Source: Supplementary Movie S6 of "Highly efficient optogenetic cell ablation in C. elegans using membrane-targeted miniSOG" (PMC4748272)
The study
The authors express miniSOG, a protein that generates reactive oxygen species under blue light, in chosen cells of living worms. They send it to different places in the cell (mitochondrial outer membrane or cell membranes) and test how illumination affects the cells and the animal.

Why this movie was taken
It is part of the tests in different neuron types. The worms, young adults, carry Punc-25-PH-miniSOG: miniSOG fused to a membrane-targeting PH domain, expressed in GABAergic motor neurons. Left panel, labelled "before illumination"; right panel, labelled "after illumination", filmed immediately after 4 min of blue light (460 nm LED, about 2 mW/mm2, by default pulsed at 2 Hz). The view is greyscale transmitted light of worms on an agar plate; no fluorescent marker is shown. It is not stated whether the two panels show the same animals. Each panel has a clock, from 00:00 to 00:52, apparently minutes:seconds (the legend says only "Time: min"). No scale bar is given.

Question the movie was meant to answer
How do these worms move and hold their bodies before illumination and after it, and is there any difference?

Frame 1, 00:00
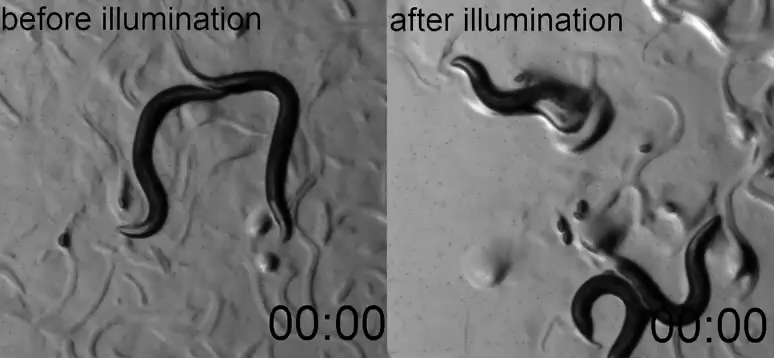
The body wall motor circuit is what is being tested here. In a worm crawling on its side, cholinergic motor neurons contract the muscle on one side of the body, dorsal or ventral, while GABAergic D-type neurons (DD and VD) relax the opposite side. In other work, worms lacking GABA still crawl, but with shallow body bends (PMC3614513), more slowly (PMC7986531), and with exaggerated head bends, because the GABAergic RME neurons normally restrain the head (PMC4854516). The unc-25 promoter is active across the GABA neurons, and the PH domain holds miniSOG at their membranes. Blue light should therefore generate reactive oxygen there, probably injuring the cells or disrupting transmission, while leaving excitation of the muscle intact.

Before illumination, two worms lie end to end, their tapered ends overlapping, each holding broad, open bends; the many grooves in the agar record earlier crawling. After illumination, several worms are in view. The upper one bends in front and ends in a dark, curved furrow where body and agar are hard to tell apart; below it bodies overlap, one hooked and another bent into a deep U. These worms can evidently still hold strong bends, so they are not uniformly limp or straightened. Posture alone cannot show whether the bends are propagating or stuck, so movement is the real test.

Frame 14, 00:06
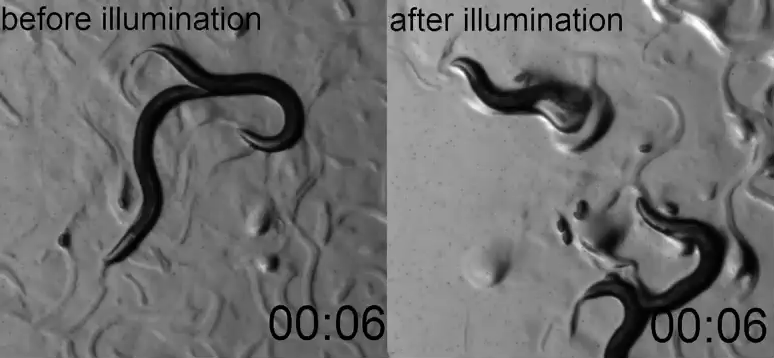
Before illumination, the motor circuit can move a worm both ways along its body axis. The two worms part: one slides away from the contact for about a second, then switches direction and travels back past its neighbour, its trailing end drawn up and finally curled inward. Its body slides through a bend that stays nearly fixed on the agar, as expected when contraction and opposing relaxation travel along the body. The neighbour advances briefly, then backs up slightly.

After illumination, propagation survives in at least some worms. The U-shaped worm advances and curls its leading end inward, while its trailing end draws toward the overlap. The hooked worm slides through its own hook, leaving only a tapered end there. The upper worm keeps the same posture throughout, perhaps immobilised or simply resting. Any GABA-neuron damage has therefore not abolished crawling in all worms, though its extent is unknown.

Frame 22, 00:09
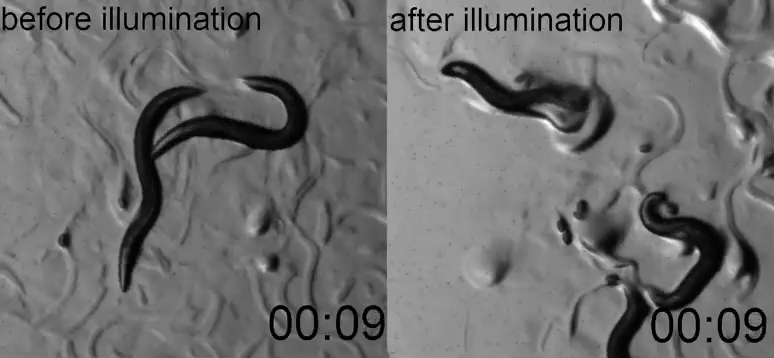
Before illumination, the motor circuit reverses its direction of wave travel again, and quickly. The end that had trailed and curled inward now leads: it uncurls, swings its tip from side to side and crosses to its neighbour's midbody within three seconds. The rest of the body follows through the same hairpin, which stays nearly fixed on the agar. The tip swings suggest this is the head, making this forward crawling, though head and tail are not clearly resolved. The neighbour mainly swings and extends its free end.

After illumination, propagation continues in the lower hooked worm, whose tapered end slides out along its groove. The U-shaped worm shifts only slightly, drawing its trailing end from the overlap while its leading end winds into a tight hook; its midbody bend barely moves. Poor relaxation on the inside of that curl could contribute, but so could a normal turn. The upper worm is not immobile, as I had suggested: its free end straightens and reaches slightly outward, while the obscured part stays put.

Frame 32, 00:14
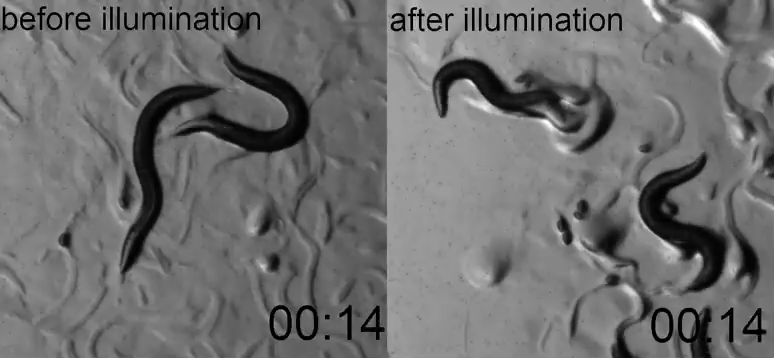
After illumination, the motor circuit can release a tight curl and send bends down the body. The U-shaped worm opens its hooked leading end and reaches outward, fastest after 00:11, while its tail end slides out of the overlap and around the lower bend. Its bends stay roughly in place on the agar as the body passes through, so this is propulsion rather than local flexing. That weakens my suggestion that failed relaxation was holding the curl, though subtler GABA loss remains possible. The upper worm also advances: its free end lengthens and arcs over into a deep bend, while its rear draws out of the furrow, leaving a curved trough with no body in it. The lower worm slides further out of view, and from about 00:12 a tapered end enters beside its departing tail, either the same worm turning back or another.

Before illumination, the hairpin worm crosses its neighbour, then reverses. Its probable head withdraws and swings while its other end slides outward, perhaps a touch-evoked reversal. The neighbour shifts only slightly.

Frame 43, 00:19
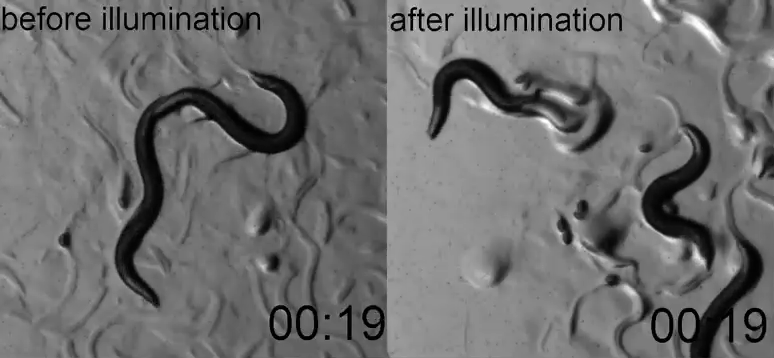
After illumination, the motor circuit can still reverse wave direction as well as drive forward travel. The U-shaped worm keeps advancing to about 00:17, its tail end slipping around the lower bend, then backs up a little: its leading tip draws back and hooks while the tail slides out again. Another worm, probably the hooked one returning, pushes tapered end first into the groove below, fastest around 00:15-00:16. The upper worm swings its free end outward, then inward, then extends it, as a foraging head would, and its rear tapers clear of the furrow, supporting slow forward progress. No worm visibly shortens on reversing, as loss of GABA signalling might cause, but these are small, unprompted reversals.

Before illumination, the hairpin worm finishes its reversal by about 00:16, then drives forward alongside its neighbour. The neighbour, having backed up slightly, then moves off opposite end first, perhaps prompted by contact at its rear. Direction changes therefore occur in both panels.

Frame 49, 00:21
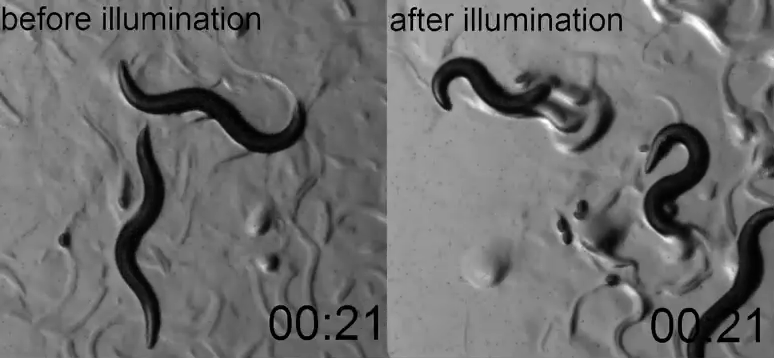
After illumination, the motor circuit drives worms in both directions at once and also lays down new bends. The U-shaped worm advances, fastest until about 00:20: its leading end curves round into a deep hook, cutting inside the groove it left earlier, while its tail draws in behind. The worm below it lifts its tip out of the old groove, swings it to the other side and carries its front out of view, so its bends are not simply dictated by the furrow. The upper worm now backs up slowly, its free end withdrawing and hooking as its tapered rear pushes out over the furrow, without obvious shortening. GABAergic relaxation may therefore persist, or excitation alone may suffice for these bends. The hooks form at leading or free ends; reduced restraint by GABAergic RME head neurons, whose silencing exaggerates head bending in other work (PMC4854516), could contribute, but so could ordinary turns.

Before illumination, the two worms separate. One draws its rear around the hairpin and sweeps its leading tip outward, while the other slides away until about 00:20, then nearly stops. Pauses thus occur without illumination too.

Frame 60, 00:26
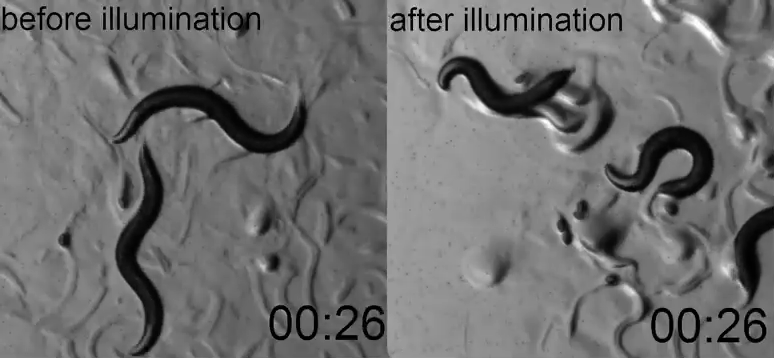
After illumination, the motor circuit still lays down alternating bends in the U-shaped worm. Its leading end opens from the hook, reaches outward and then curls the opposite way, while its tail draws in around the deep bend behind it; most of this advance occurs by 00:24. Contraction therefore still alternates between the two sides. The bends are not the shallow ones expected from severe GABA loss: the sharpest quarter of this body typically turns through about 130 degrees, against about 105 and 75 degrees in the two worms before illumination. Weak opposing relaxation need not be the cause, since ordinary turning also deepens bends. The worm nearest the edge pulls its tapered end along a curved path as it leaves. The upper worm backs up only slightly, hooking its free end again as its rear emerges further from the furrow.

Before illumination, the former hairpin worm advances until about 00:23, when its neighbour's end contacts it. It then reverses, perhaps because of that touch, bends its front sharply toward the neighbour and starts forward again on a new heading. The neighbour shifts back slightly, swings its free end like a foraging head and then creeps forward. Both panels thus mix crawling, reversals and near-pauses.

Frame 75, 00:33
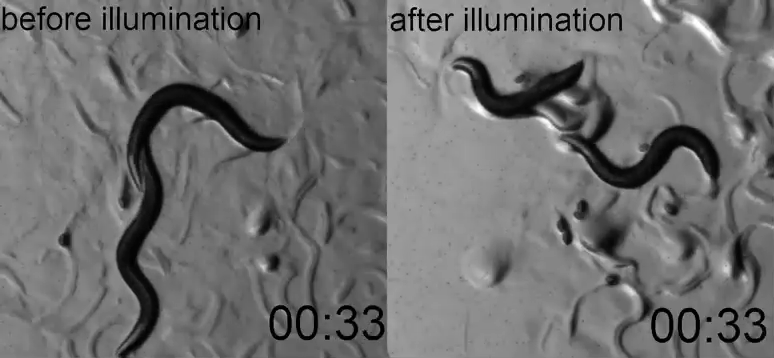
After illumination, the motor circuit of the U-shaped worm pauses, then drives a clear burst of forward travel. Its leading tip curls tightly and makes little headway until about 00:30, while its tail shifts back along the deep bend. The curl then opens, and the tip sweeps out to the furrow beside the upper worm by 00:33. Its bends alternate and propagate, so it is not locked, but both illuminated worms are more tightly bent than those opposite: their sharpest quarter-body typically turns through 120-125 degrees, against about 90 in the measurable worm before illumination. The edge worm leaves view.

The upper worm only creeps backward, its front withdrawing by roughly a third of a body length since 00:19. Both illuminated worms are about a fifth or more shorter than that worm before illumination, at similar width. Contraction of both sides together, possible with GABA loss, could shorten them, but a shortened body should also widen; smaller worms, different magnification or a hidden tail tip could account for it.

Before illumination, one worm advances until about 00:29, backs up until about 00:31, then bends sharply and drives forward along its neighbour, a reversal and turn that changes its heading. The neighbour mostly shifts and swings its far end.

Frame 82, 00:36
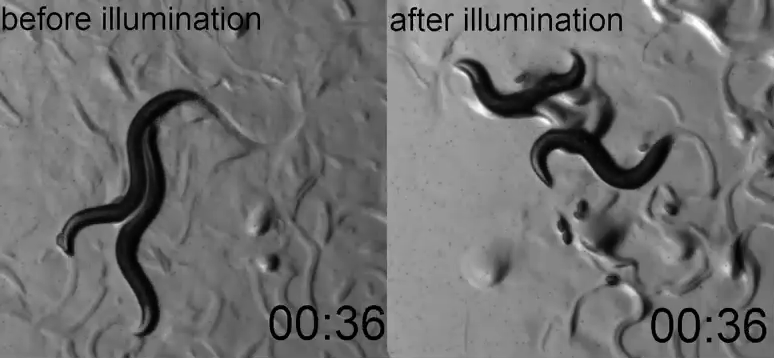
After illumination, the motor circuit of the formerly U-shaped worm carries its forward run on into a new deep bend. Its tip probes along the furrow until about 00:34, then turns away and curls into a broad hook, while its tail draws around the last bend and leaves an empty groove. The midbody bend stays nearly fixed on the agar as the body passes through it, so contraction still alternates along the body. The worm covers roughly a third of its length, much like the advancing worm before illumination, so wave propagation is preserved in this animal.

The upper worm barely travels, but its rear curls sharply outward. That end now shows a thin, whip-like tip, while the opposite end is blunter with a pale central streak, probably the pharynx, so this is most likely the tail bending. The visible body regains length as the tip appears, so part of its earlier short look was a tail tip hidden from view rather than contraction.

Before illumination, the advancing worm bends away from its neighbour and draws its tail around the hairpin. The neighbour backs up slightly and swings its far end, perhaps prompted by contact.

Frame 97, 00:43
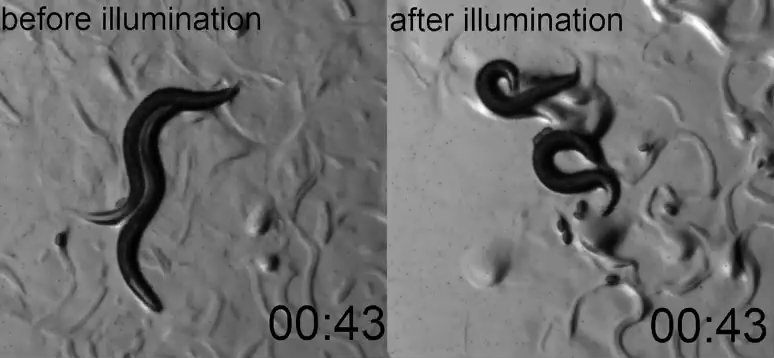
After illumination, the motor circuit of the formerly U-shaped worm carries out a complete, omega-like turn. Its leading end curls back until it meets the midbody and closes into a ring at about 00:39-00:40. As the ring loosens at 00:40-00:41, two small ovals appear one after the other against the outer curve of its midbody: almost certainly eggs, so its vulval muscles still work. The tip then slides out beside the tail and bends the opposite way. Deep contraction is thus released and followed by an opposing bend, which argues against a locked, coiled state. Because the vulva is ventral, eggs on the outer side imply that the worm curled dorsally. Ordinary omega turns are ventral, deepened when tyramine suppresses GABA release from VD neurons, whereas killing DD neurons deepens dorsal bends (PMC3614513). Weak dorsal inhibition could therefore contribute here, but one turn cannot show it.

The upper worm straightens one end by 00:39, then curls it toward the opposite side into a nearly closed hook, while the other end draws in. The curling end leads, as expected of the head, and this worm is not simply stuck.

Before illumination, one worm backs up until about 00:40, advances until 00:42 and reverses again, while its neighbour mainly withdraws and swings its far end.

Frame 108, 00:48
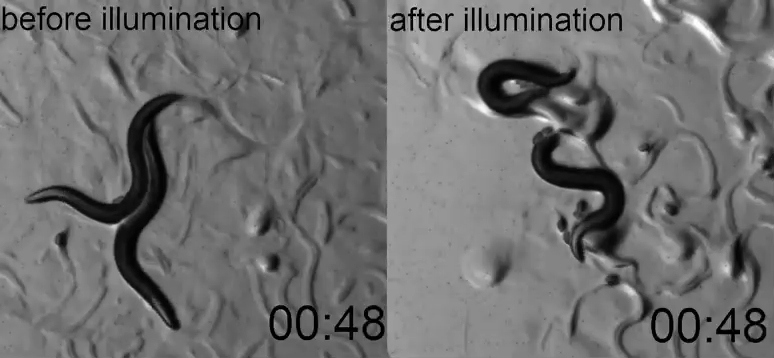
After illumination, the motor circuit can still drive a hairpin reorientation in the upper worm, the least mobile animal until now. Its hooked leading end slides inward against its own rear by 00:45, then extends along it while the rear draws in. By 00:48 the tip bends slightly outward, so the curl becomes a route for travel. This weakens the idea that it was locked by contraction on both sides, although its slow earlier movement could still reflect partial GABA loss.

The other worm leaves its omega-like turn: its tip bends sharply the opposite way and advances until about 00:46, drawing its tail around and opening the ring into an S. It then mostly swings its tip. Alternation of contraction and relaxation thus survives the turn.

Before illumination, one worm finishes backing at 00:44, then drives forward beside its old groove, with a slight retreat near 00:47. Its neighbour creeps along, swinging its far end. Both panels therefore show active reorientation and no clear paralysis.

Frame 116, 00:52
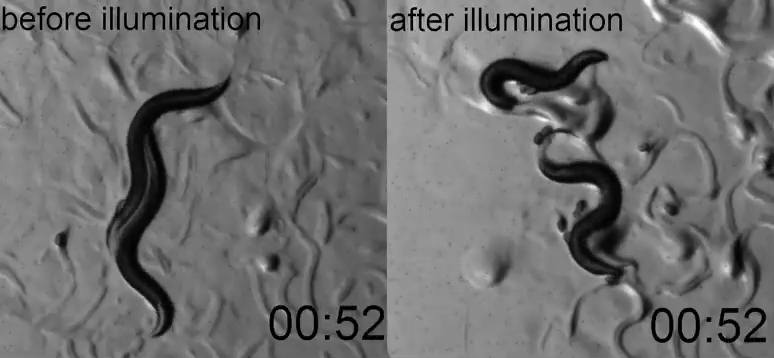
After illumination, the motor circuit completes the upper worm's reorientation. Its leading end slides out of the hairpin and its rear draws in around the bend, opening the loop by 00:52. The other worm moves its leading tip from one side to the other and advances, fastest after 00:51; as its tail leaves the old groove, the two eggs stay behind on the agar. Contraction therefore still alternates along both bodies, and neither animal is locked.

Before illumination, the circuit produces a faster manoeuvre. One worm pulls its probable head out of its groove and backs up by about 40% of its body length in under two seconds, by 00:50. From 00:51 it drives forward on a new path, along its neighbour. The neighbour stays nearly still until its free tip curls at the end.

No reversal this fast appeared after illumination; the upper worm's longest retreat, about a third of its length, took some 14 seconds. In other work, loss of GABA transmission slows crawling in both directions (PMC7986531), so this fits partial GABA loss, but with so few worms it may be chance. Overall, the illuminated worms are not paralysed and still propagate bends, but they are more tightly bent and the upper one travels little. Neither transmission nor touch-evoked shrinking was tested.

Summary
During crawling, cholinergic motor neurons contract muscle on one side of the body while GABAergic D-type neurons relax the other, so bends travel along the worm. PH-miniSOG should oxidatively damage GABA neuron membranes under blue light, but the movie shows only behaviour. Before illumination, two worms part within the first second, then mix forward runs, reversals and turns. One reverses by about 40% of its body length in under two seconds until about 00:50, then advances from 00:51. After illumination, worms still propagate bends, but hold tighter ones. The formerly U-shaped worm uncurls by 00:14, lays down opposite bends by 00:26, runs forward to 00:36, closes into a ring at about 00:39-00:40, lays what are almost certainly two eggs at 00:40-00:41, then leaves in an S. The upper worm stays almost still until 00:06, creeps and hooks until about 00:36, then turns through a hairpin by 00:52. Relaxation may still oppose contraction well enough for crawling, or excitation alone suffices.

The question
There is a difference, but it is uncoordinated posture and slow travel rather than paralysis. Worms in both panels crawl, reverse and reorient; after illumination, none is visibly paralysed or permanently coiled (00:14, 00:26, 00:36, 00:52). Where bodies can be traced singly, the sharpest quarter-body typically turns through about 70-100 degrees before illumination and 120-130 after. The U-shaped worm sweeps new ground about as fast per body length as the worms before; the upper worm manages roughly half that and stays local for about 36 seconds. The authors' legend calls these animals uncoordinated (Unc) immediately after light. Two or three worms per panel, possibly different individuals, cannot establish the effect alone. In the paper's movie of worms with miniSOG in muscle, illuminated animals are nearly motionless, so this is a milder outcome. In its movie of worms with untargeted epidermal miniSOG, described as locomoting normally, hairpins and coils appear before light too, so a single hook is not diagnostic.

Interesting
First, the illuminated worms look shorter for their width (00:26 and 00:36 in both panels): about 8-9 body widths, against 10-11 before by the same measure. Raised muscle tone after weakened GABA inhibition could explain this, but their width is not greater, so size, magnification or hidden tips may. Confidence is low; measure midline length in the same calibrated animals before and after light, with non-transgenic and unc-25 mutant controls.

Second, deep hooks and a ring appear after illumination (00:26, 00:39-00:40). Loss of GABA makes body bends shallow (PMC3614513), but losing or silencing the GABAergic RME neurons exaggerates head bends (PMC4854516), which would suit hooks that start at the leading end. The eggs lie on the outer side of the ring, so that turn was probably dorsal, unlike an ordinary ventral omega turn; uneven loss of DD and VD function could do this. Confidence that bends are deeper in these worms is moderate, in the cause low; compare head and body curvature by side, with illuminated non-transgenic controls.

Third, crawling persists immediately after light, but no fast reversal is seen. GABA transmission is needed mainly for fast undulation in other work (PMC7986531), so slow crawling may survive its partial loss. Record inhibitory currents at the neuromuscular junction, test touch-evoked speed and shrinking, and image GABA neurons over the following hours, since degeneration may lag behind illumination.

